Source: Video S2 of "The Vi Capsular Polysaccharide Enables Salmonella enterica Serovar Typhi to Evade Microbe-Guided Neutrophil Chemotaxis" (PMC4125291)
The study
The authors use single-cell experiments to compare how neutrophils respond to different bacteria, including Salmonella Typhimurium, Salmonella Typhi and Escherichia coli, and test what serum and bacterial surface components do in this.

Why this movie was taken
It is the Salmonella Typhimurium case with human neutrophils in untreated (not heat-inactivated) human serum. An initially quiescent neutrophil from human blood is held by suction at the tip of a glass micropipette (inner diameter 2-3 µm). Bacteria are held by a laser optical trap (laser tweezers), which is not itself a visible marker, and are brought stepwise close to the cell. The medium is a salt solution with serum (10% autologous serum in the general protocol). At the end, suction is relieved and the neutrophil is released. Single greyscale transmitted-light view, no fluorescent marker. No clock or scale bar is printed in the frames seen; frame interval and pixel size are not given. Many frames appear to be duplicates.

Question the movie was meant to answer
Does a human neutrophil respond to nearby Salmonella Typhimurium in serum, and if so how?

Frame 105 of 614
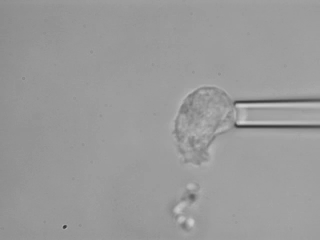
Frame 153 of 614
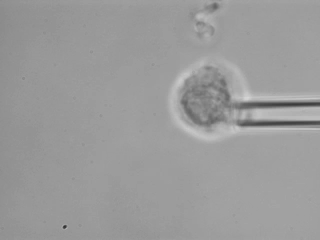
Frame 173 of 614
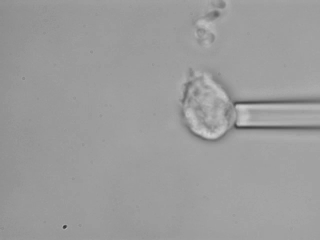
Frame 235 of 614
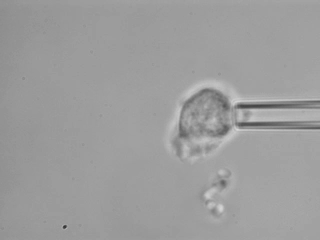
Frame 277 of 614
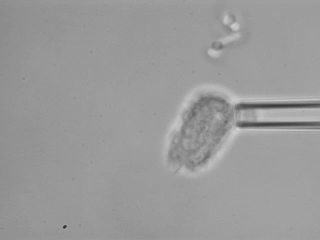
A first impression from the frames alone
Repeated reversal by building a new front at the former rear, with no U-turn and no locked back. The neutrophil answers each transfer of the bacteria by dismantling one ruffled front and raising another on the former rear or flank (105-140, 210-235, 279-315, 368-385, 439-473). It does not swing the old front round. Adherent crawling neutrophils commonly steer an existing front or keep a refractory, contractile rear. Here the rear stays responsive through five reversals. A guess is that without a substrate, myosin II and adhesion cannot fix a stable uropod. Another is that each polarity state is too young to lock in.

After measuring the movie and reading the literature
Held neutrophil grows fresh fronts when target moves
In this one human white blood cell held on a pipette, all five times bacteria were carried to its other side it pulled in its old protrusion and grew a new one facing them, as the same kind of experiment with yeast particles had already shown.

What cannot be tested comes first. The reason the former rear stays responsive needs polarity reporters, an adherent comparison and varied holding times. This greyscale movie of one held cell has none, so the proposed roles of substrate, myosin II and polarity age remain guesses.

What is seen is clear. A Salmonella clump was carried to the opposite side of a pipette-held human neutrophil five times, and in 5 of 5 transfers the old front shrank while a separate new one grew facing the clump. At 213-221 and 377-385 both fronts coexist. At 281-291 an upper ruffle rises as the lower fades. At 453-467 the cell becomes nearly round first. The angular map supports three of these; at 117-143 it shows a sweep and at 447-471 it is confounded by body shift, so those two rest on the frames. New ruffles follow arrival by about 8-22 frames, roughly 16-44 s on a clock inferred from Fig 1B.

The wider wording fails. Of three quarter-turn moves, one swung the existing front, one added a second front beside the old, and one is out of focus. New fronts often begin on a flank, since the pipette blocks one side.

In other movies 4 of 6 transfers viewed closely gave a fresh front: two of two with E. coli, two of three with non-capsulated S. Typhi, and none of one in a mouse cell, whose front swung round continuously, unless the cell itself rotated. No front formed before contact in sampled heat-inactivated frames.

The source paper says the pseudopod responded quickly to relocation and shows stills from several sides (Figs 1, 3, S2-S4), but does not discuss how. Fig S4 shows much smaller protrusions with anti-C5a, though small ruffles still face the bacteria.

The nearest paper, PMC3551912, moved zymosan around pipette-held human neutrophils and stated that the pseudopod did not gradually turn but retracted and was replaced from unperturbed surface facing the target. PMC4466529 repeats this with Coccidioides. Only the target and the run of five reversals are left as new. PMC8595366 shows that weakly polarised HL-60 cells can reverse while strong rears are refractory through myosin II, and PMC10553818 shows U-turns or depolarisation after back stimulation. These make the mechanism plausible, not shown. The finding is real but ordinary.

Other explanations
1. Old front travels continuously round the flank. Against: separate coexisting or sequential fronts at 213-221, 281-291, 377-385, 455-467. For: the map sweep at 117-143, countered by eye in a check. About 5% for the five reversals; it is what is seen in the 477-513 quarter turn and in S8.
2. Passive rotation of the cell on the pipette. Against: two fronts at once, and collapse of the old front to a smooth contour. Under 5% in the main movie; cannot be excluded for S8, which has no body landmark.
3. Focus or halo artefact. Against: outlines change without refocus at 205-219 and 363-379; refocus at 279, 381 and 445 explains only sector jumps at those frames. About 2%.
4. Polarity too young to lock: each state lasted roughly 80-100 frames, or 160-200 s (inferred clock). About 30%; not separable here from rival 5.
5. No contractile rear because the cell is held without a substrate and not migrating. About 35%; untested.
6. The pipette limits where fronts can form. Plausible for the left-side bias, not for the direction. Contribution about 15%.

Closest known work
PMC3551912 (2013; opened, keyword passages), nearest: pipette-held non-adherent human neutrophils, zymosan moved around them. 'The pseudopod did not gradually turn to follow the target particle'; the previous one retracted and a new one formed from an initially unperturbed surface facing the new position, with tip traces. Same: core observation, assay, cell type. Differs: zymosan, serum heated to 48C. Left as new here: only the target (Salmonella) and the count of five successive reversals in one cell.
PMC4466529 (2015; opened): Coccidioides; previous pseudopod retracted within 1-2 min while a fresh one extends toward the new position.
PMC8595366 (2021; opened): HL-60 cells in channels; weakly polarised cells can reverse, strong rears are refractory via RhoA/ROCK/myosin II. Same explanatory idea; confined migrating cells, optogenetic input.
PMC10553818 (2023; opened): migrating HL-60 cells stimulated at the back make U-turns or depolarise. The contrasting case.

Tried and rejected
First outline-based polar map merged halo, clump and cell and cut the cell at the pipette; used only for clump positions. The gradient map in a check used a wrong cell centre (y=133 instead of 114); discarded. The corrected texture map detects the S8 swing, so it can see turning, but body displacement can mimic turning (117-143) and confounds 447-471; those were settled by eye. An angle-dependence idea from an earlier draft was cut back, since the two readable quarter turns differ. Frame-to-second matching with Fig 1B was by eye, not registered. Other movies were sampled, with close series only around chosen transfers.

